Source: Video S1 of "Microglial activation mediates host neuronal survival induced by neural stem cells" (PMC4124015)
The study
The authors culture 250 µm brain slices from adult (8- to 10-week-old) ICR mice on a porous membrane, with or without mouse embryonic neural stem cells (neurospheres) in the compartment below, so that the two do not touch. They test whether the stem cells affect neuronal viability in the slice and whether the slice's own microglia are involved.

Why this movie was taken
To record the behaviour of live microglia in a slice co-cultured with neural stem cells; a separate movie shows a mock-treated slice. Microglia are labelled with Alexa Fluor-IB4 isolectin (shown in red). Single panel, confocal, 20× dry objective; each time point is a stack of about 10 optical sections spanning up to 100 µm, rendered as a 3D volume. The paper gives a 5 min interval and 4 h of imaging; the printed clock runs from 0 to about 4 h 54 min. Scale bar 30 µm.

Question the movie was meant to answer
Do microglia in the co-cultured slice move their cell bodies, only extend or withdraw branches, or stay unchanged, and how many are there?

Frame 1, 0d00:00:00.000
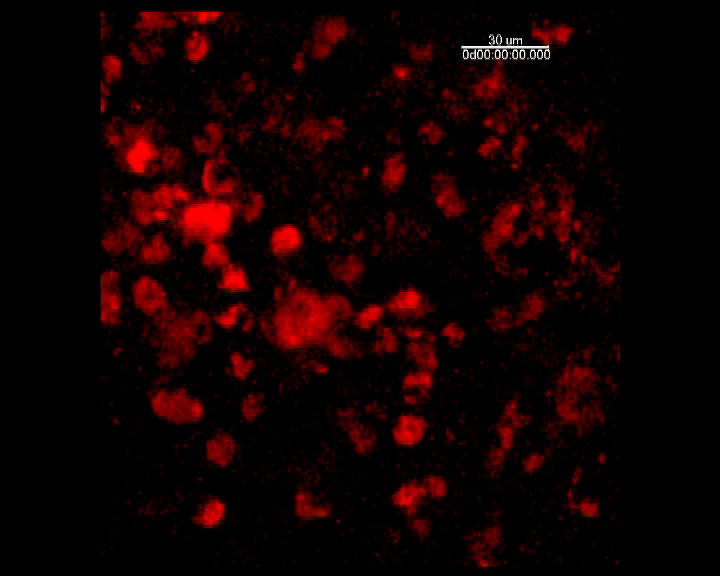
The tissue is an adult mouse brain slice, kept alive on a membrane above embryonic neural stem cells that can reach it only through secreted factors. Its resident immune cells, the microglia, are marked by IB4, a lectin that binds α-galactosyl sugars on their surface and also on blood vessel endothelium. In intact brain, microglia hold their cell bodies nearly still while fine branches sample the surroundings. Slicing releases ATP. In other work, ATP first draws branches toward damage; stronger or lasting activation then makes the cells retract branches, round up, migrate and sometimes engulf debris (PMC7290360). The movie asks which of these behaviours they show when stem cell signals are present.

At the start, the labelled population is dense and mostly compact: several dozen IB4-positive bodies, many about 8–12 µm across, lie within a field roughly 180 µm wide. Few carry visible branches, which suits an amoeboid, reactive state, although thin processes could be lost at this resolution. Some cells are angular or elongated, possibly polarized. Hollow profiles probably reflect surface labelling, perhaps around engulfed material. The largest masses, near 25 µm, are probably clustered or overlapping cells, since the depth is rendered together, so an exact count is unsafe. Motility, and any effect of the stem cells, cannot be judged yet.

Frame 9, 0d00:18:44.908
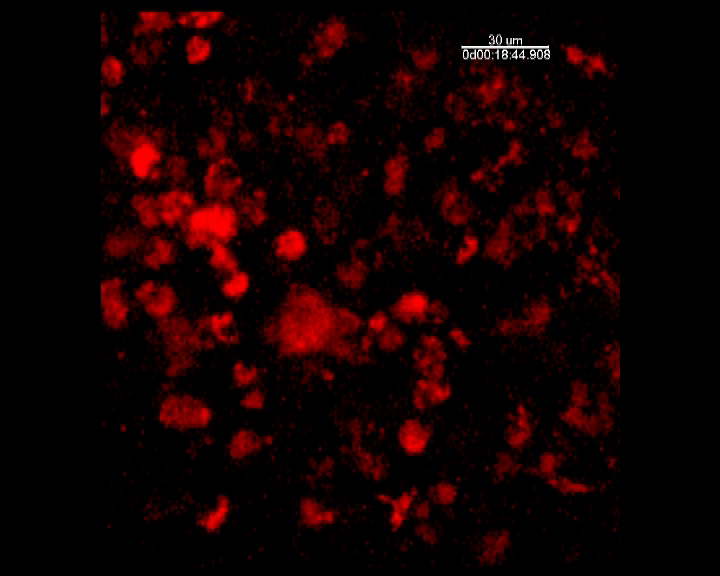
The microglia are actively remodelling, and some are moving their cell bodies within 19 minutes, so the compact population is not inert. Most bodies share a drift of about 2–3 µm, which is probably the slice moving, so only motion beyond it counts. A rounded cell in the lower left first draws out a broad point toward the tissue centre, and its body then lies about 6 µm that way beyond the drift, with a small protrusion still ahead: the order expected of actin-driven crawling. A cell near the upper right edge probably shifts about 12 µm, if it is the same cell.

Other cells reshape more than they travel. A compact cell low in the field becomes stellate with several short processes, and a rounded neighbour elongates. So thicker processes can be resolved here, which makes the scarcity of branches more believable. The large central mass stays put, as do many others. An elongated cell newly visible right of centre may have moved up from deeper tissue. Without the mock slice, stem cell signals and slicing injury remain equally possible triggers.

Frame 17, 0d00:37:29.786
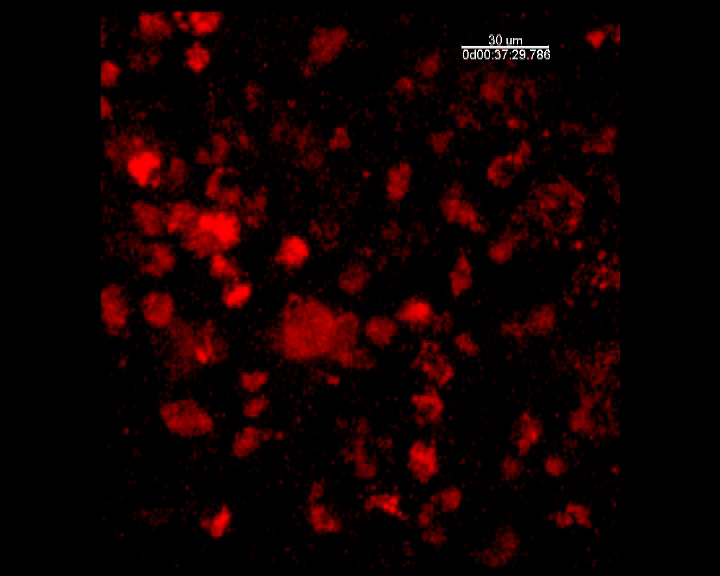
The microglia keep crawling, but in bursts: single cells pause, then relocate. The fastest is a bright cell between the central mass and the left-hand cluster. It probably shifts about 8 µm toward the cluster in nine minutes, then about 13 µm back and beyond in the next nine, roughly 1.4 µm/min, to lie J-shaped over a broad, faint cell. A rounded cell below and lateral to the central mass barely moves at first, then roughens and shifts 4–5 µm beyond the shared drift. The elongated cell right of centre probably also pauses before moving about 10 µm. The earlier lower-left crawler has slowed, although its protrusion persists.

Processes prove short-lived. The stellate cell low in the field folds its arms into a broad, elongated body, while its neighbour sends out a curved process roughly 10 µm long. This turnover suits repeated actin assembly and contraction rather than a return to the stable ramified form.

In the upper right, a thin, elongated cell curls into a cup around an unlabelled space. A small ring also appears at the edge of the central mass. Either could be a phagocytic cup, but no target is labelled and no engulfment is seen. The central mass remains in place, now looking more lobed, supporting clustered cells.

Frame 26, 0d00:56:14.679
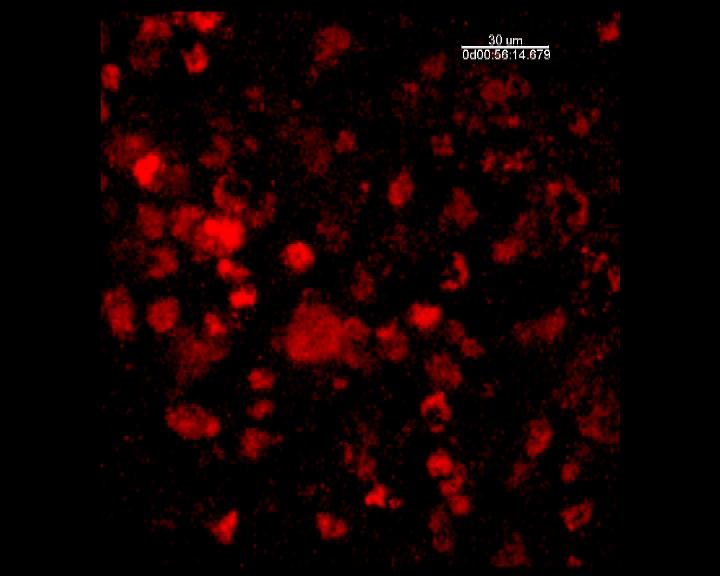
The microglia go on crawling and folding, and more of them now bend into rings and cups. Below and lateral to the central mass, a cell closes around a dark space about 4 µm wide within nine minutes, then partly opens again. Right of centre, a diamond-shaped cell probably moves back about 9 µm as it folds into a cup, then becomes a crescent. These shapes suit phagocytic cups, but curling membrane ruffles or vacuoles would look similar. The earlier upper-right cup has broken into an irregular band, and the ring on the central mass dims but remains faintly visible; neither shows completed engulfment.

The fastest cells double back rather than hold a course. The bright cell over the broad, faint one probably returns about 9 µm in nine minutes, then moves about 5 µm toward the central mass and gathers up. A cell in the upper right corner stretches outward, then gathers into a compact body about 5 µm farther along, beyond the shared drift. The formerly stellate cell low in the field contracts about 6 µm away from its tail, leaving a small labelled piece, perhaps a trailing process. A nearby rounded cell becomes two adjoining profiles; a neighbour rising from depth is likelier than division. Many bodies still only drift.

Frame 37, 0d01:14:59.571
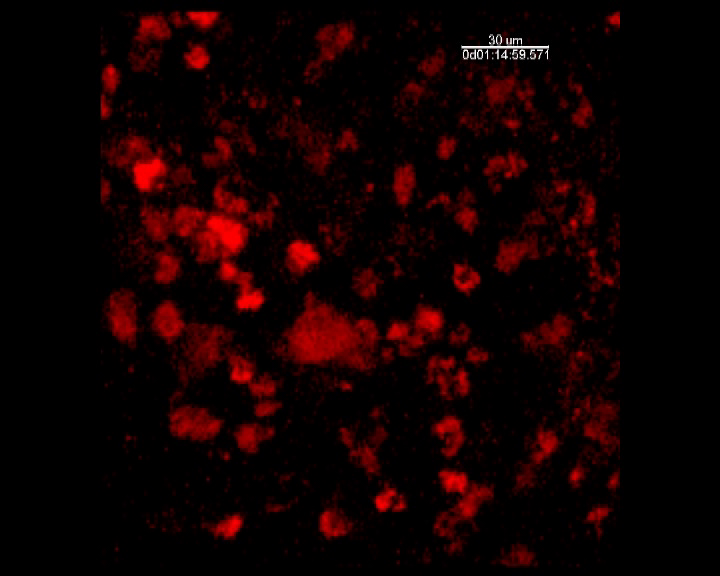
At least one microglial cell now crawls well beyond its own length. The bright cell between the central mass and the left-hand cluster, the one already roaming there, probably moves about 8 µm toward the mass as it opens into a cup, then turns and covers another 12 µm before stopping beside a neighbour. At roughly 0.9–1.3 µm/min it keeps up its earlier pace; its repeated turns suggest local guidance or random search rather than a tissue-wide gradient. Its identity rests on successive jumps matching.

The crescent right of centre closes into a ring about 9 µm across within nine minutes and stays closed for the next nine. That persistence strengthens the case for phagocytosis, though a vacuole remains possible. The ring below it opens into a hook while shifting about 7 µm beyond drift.

The low stellate cell re-extends short arms and then withdraws them. One arm reaches the small piece beside it, making an attached process likelier than shed debris. The central mass and most left-hand cells only drift, so motility remains uneven.

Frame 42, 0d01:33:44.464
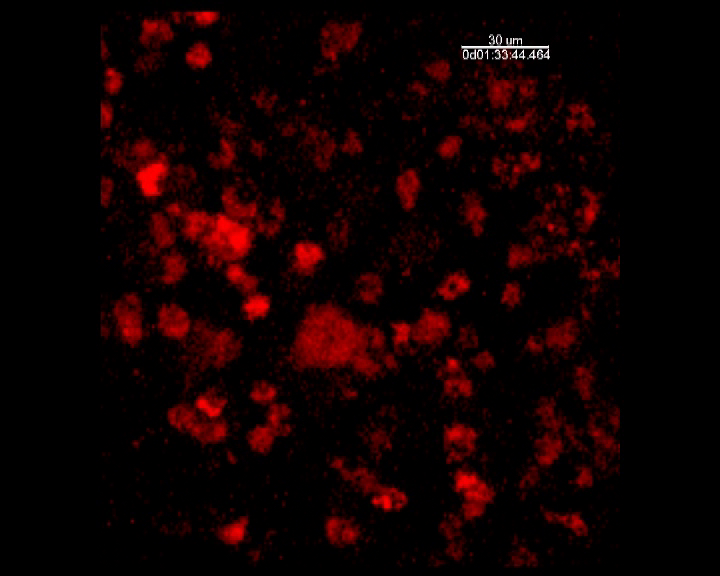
The microglia remain motile, and the fastest travel comes in the second half of this interval. The same bright crawler first shifts only about 4 µm, still against its neighbour. It then probably travels about 14 µm in nine minutes, to lie as a cup on the large elongated lower-left cell. At some 1.5 µm/min this matches its fastest earlier run and again ends at another cell, so one cell seems to run, stop at a neighbour and run again. Contact is uncertain because depth is projected, and a cell rising from depth could look similar.

The ring right of centre keeps its dark core while moving about 5 µm toward the central mass. A core that travels with its cell suits a phagosome or large vacuole better than a cup held around fixed tissue, but its contents are unlabelled. Beyond it, a small cell becomes visible and shifts about 3 µm.

Near the lower right edge, a cell moves roughly 10 µm inward and ends with a process pointing ahead. A faint V-shaped cell stretches toward the low stellate cell, which has folded its arms again. The central mass only drifts.

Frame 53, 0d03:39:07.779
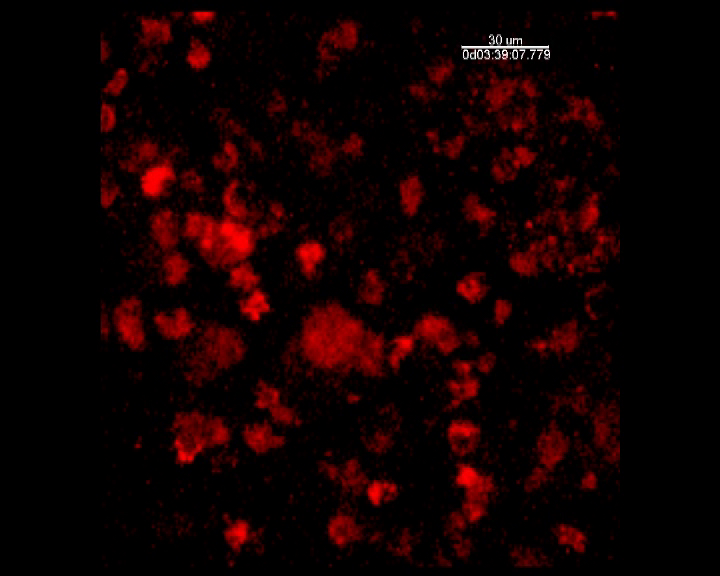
The microglia keep reshaping and making local moves, but the printed clock leaps from 1 h 43 min to 3 h 39 min between successive volumes. Cell shapes and positions on the two sides match as closely as those of volumes nine minutes apart, and far better than those 100 minutes apart earlier in the recording; shared drift is about 1 µm. So the true pause was probably short and the clock overstates it; cells standing still for two hours and then resuming is the less likely alternative. Speeds across it are unsafe.

The cup on the large lower-left cell first closes around a dark core within nine minutes. After the leap, a bright rim lies about 12 µm farther on, at that cell's outer edge, probably the same cell sliding across it. The ring right of centre turns back, moving about 4 µm away from the central mass, mostly before the leap, with its core still visible. This favours a carried vacuole or phagosome and weakens sustained attraction to the mass.

A cell in the lower-right column becomes a clear ring, while two rounded left-hand cells sprout short arms. The lower-right-edge crawler loses its leading process and rounds up. None becomes fully ramified.

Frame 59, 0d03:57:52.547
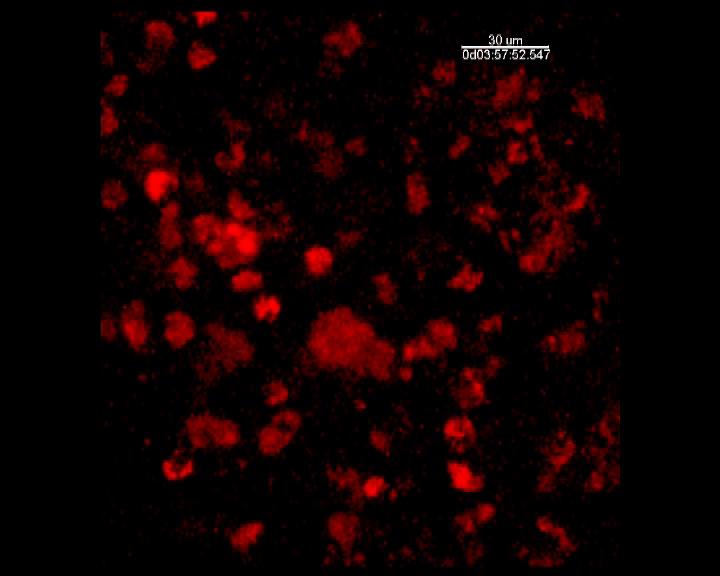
The microglia keep making and breaking contacts with one another. The bright rim on the large lower-left cell has left it within nine minutes: it stretches into a narrow hook centred about 9 µm farther out beyond drift, then gathers into a cup around a dark core, coming back about 5 µm. That supports a separate cell sliding across its neighbour rather than being engulfed.

The ring right of centre stays closed for nine minutes, then opens into a ragged, pointed shape as it shifts about 5 µm, only partly toward the central mass. Losing its core weakens the case for a stable phagosome, though rotation could hide it. Below it, a small cell that had barely moved sets off toward the mass and its neighbours, about 6 µm in the second step. Beside the mass, a bright cell leaves a small labelled piece and reaches its outer neighbour, probably detaching from a tail.

The lower-right-edge cell, recently rounded, stretches again into a bent band, while an armed left-hand cell rounds up. These reversals fit cycles of protrusion and contraction, not progressive ramification. The mass only drifts.

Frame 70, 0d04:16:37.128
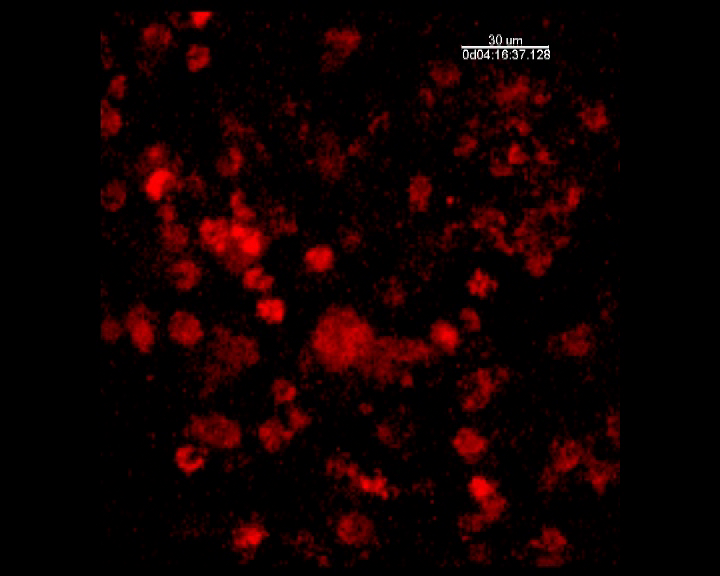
The microglia now mostly reverse recent moves and rejoin neighbours, so their motility looks largely exploratory, with one steadier exception. The small cell right of centre keeps crawling toward the bright outer neighbour of the central mass, 4–5 µm in each nine-minute step, and lies about 13 µm from where it was at 3 h 48 min. By contrast, the cup that had left the large lower-left cell moves back about 4 µm beyond drift in the first nine minutes, then stays beside it. Its dark core persists throughout, which suits a carried phagosome or vacuole, still unproven.

Beside the central mass, the gap to the inner of two neighbours closes in the second nine minutes. A broad, dimmer bridge forms there while the outer neighbour rounds up. The inner cell probably flattened against the mass, though overlap in depth could look the same, so its earlier departure was not lasting.

The ragged cell right of centre compacts, then moves about 4 µm away from the mass and sprouts several stubby arms. In the lower-right column, one cell stretches to meet the cell below, while the ring above it fills in. The bent lower-right-edge cell gathers up again. Short arms still come and go without ramification.

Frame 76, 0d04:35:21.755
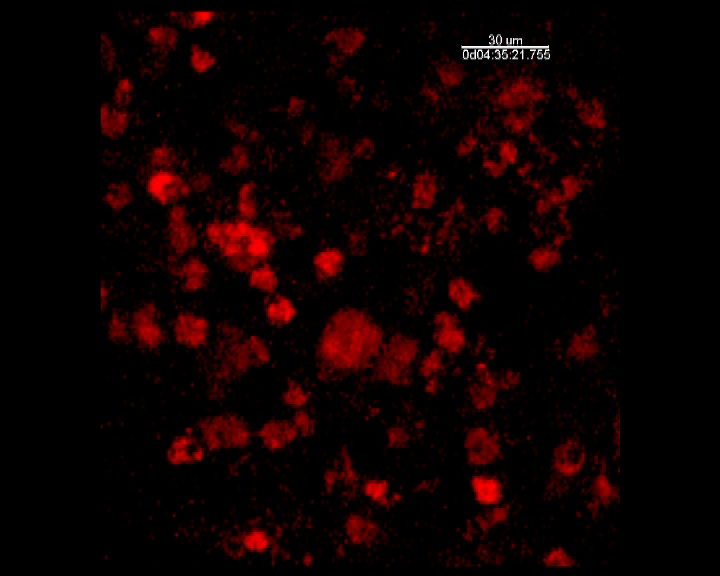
The microglia keep exchanging contacts, and the bridge beside the central mass comes apart. It first becomes lobed around a dark gap, then resolves into a broad body against the mass and a narrow, jagged one farther out. My reading of it as one flattened cell now looks less likely; overlapping cells fit better, though one retracting cell could leave such a piece.

Beyond the bridge, a small cell crawls about 5 µm in each nine-minute step, beyond drift, until it abuts the bright outer neighbour. The many-armed cell right of centre withdraws its arms, closes briefly around a dark core, then shifts about 6 µm back toward this group and loses the core. Such a brief core looks more like membrane folding than a lasting phagosome.

The cup by the large lower-left cell slides about 5 µm outward, mostly late, and now shows more than one dark hollow. Near the lower right edge another cell curls into a ring. The central mass only drifts.

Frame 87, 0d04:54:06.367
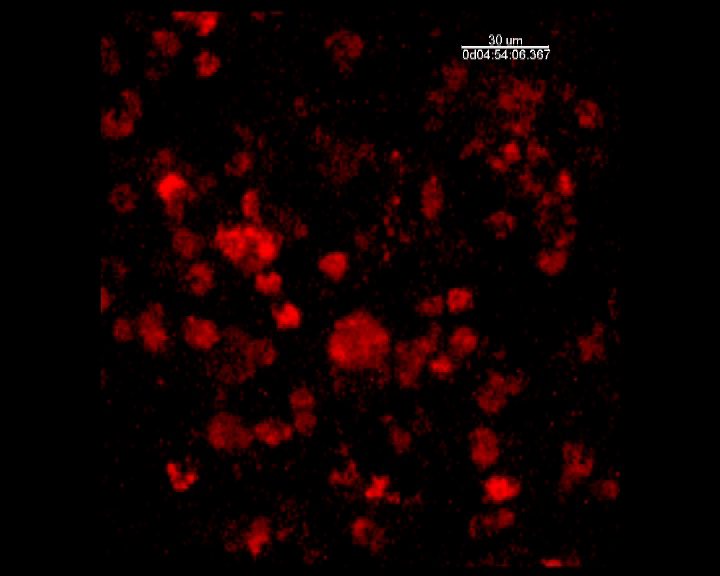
The microglia end the recording still crawling and remaking contacts. The cup by the large lower-left cell leaves it again, travelling about 8 µm outward beyond drift in two similar steps. It ends as a V without its dark core, so my earlier reading of a carried phagosome weakens; membrane folding fits better.

Beside the central mass, the bridge re-forms and splits again, leaving a forked body separated from the mass by a thin gap and the jagged piece gathered into a compact, bright profile. Separate, touching cells now seem likeliest. The small cell that had joined the outer neighbour probably detaches and crawls about 5 µm in each step, passing the cell right of centre, though it could be a shed piece. If it is one cell throughout, it has moved about 30 µm in 66 minutes with little backtracking, so steady travel occurs beside the back-and-forth roaming.

Several dozen bodies remain, without obvious loss, accumulation or ramification. Some microglia therefore move their cell bodies while many reshape in place; this slice alone cannot tie that to stem cells.

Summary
The IB4-labelled cells, presumably mostly microglia, stay compact and reactive-looking throughout, while a minority crawl through the slice. In other work, ATP first draws microglial branches toward damage, and lasting activation then makes them retract, round up and migrate (PMC7290360). Here, cells draw out a point before the body follows by 19 min. Single cells then move in bursts, from about 0.5 to probably 1.5 µm/min, with fast runs already by 28–37 min. One bright crawler accounts for most of the longest runs: it roams between the central mass and the left-hand cluster, crosses a large lower-left cell and ends about 50 µm from its start, after a path near 130 µm, if every match is right. A smaller cell travels about 30 µm almost one way between 3 h 48 min and 4 h 54 min. Others form stubby arms, crescents or rings, many lost within one or two steps, though one ring lasts longer. Across the clock's leap from 1 h 43 min to 3 h 39 min the cells change no more than in one nine-minute step, so the real gap was probably short. Most bodies, including the central mass, mainly follow the slice's drift. No cell becomes fully ramified, and neither division nor engulfment is established.

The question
Some microglia move their cell bodies; many others reshape in place or only drift, so the population is neither unchanged nor limited to branch movement. The movie answers this clearly for movement. The 19 to 94 min and 3 h 48 min to 4 h 54 min intervals show it best, although the longest runs depend on matching cells between volumes.

It answers number only partly. About 60–110 bright profiles appear in a field about 180 µm square, depending on the brightness cut-off, with no net change between first and last volumes. Overlap in depth, lobed cells and possible vessel labelling prevent an exact cell count.

In the mock-treated slice the profiles are about as densely packed but far calmer: beyond drift, about 0.4% of local shifts exceed 3 µm per ten-minute step, against about 9% per nine-minute step here. That fits a motility-promoting effect of the stem cells, but it compares one field of each, and slice-to-slice differences remain possible.

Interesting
1. Cells repeatedly meet, separate and sometimes return. This could be mutual sensing, chance encounters in crowded tissue, or visits to unlabelled neurons; in slices from prion-infected mice, reactive microglia migrate, pause against neuronal bodies and leave again (PMC12782555). Confidence is moderate that contacts change, low that they are true touching. Neuronal labelling, 3D tracking and comparison with randomized tracks would test it; blocking P2Y12 or P2Y6 would probe purinergic guidance.

2. Rings and cups open, close and sometimes travel. Membrane folding, macropinocytosis, phagocytosis or partial wrapping of an unlabelled cell could produce them. The shapes are clear, but their function is uncertain. Labelled debris, fluorescent dextran and a lysosomal marker would distinguish uptake from folding.

3. Motile cells lie beside nearly stationary ones, and the 25 µm central mass persists. Local cues, different activation states or non-microglial IB4 labelling could explain this. Confidence is high for unequal movement, low for cause. Also, shared displacement is only about 5–9 µm near the upper edge but about 15–19 µm around the centre and more toward the lower right, suggesting tissue deformation. A nuclear dye, Iba1 and CD31 staining, and tracking against fixed tissue landmarks would help.

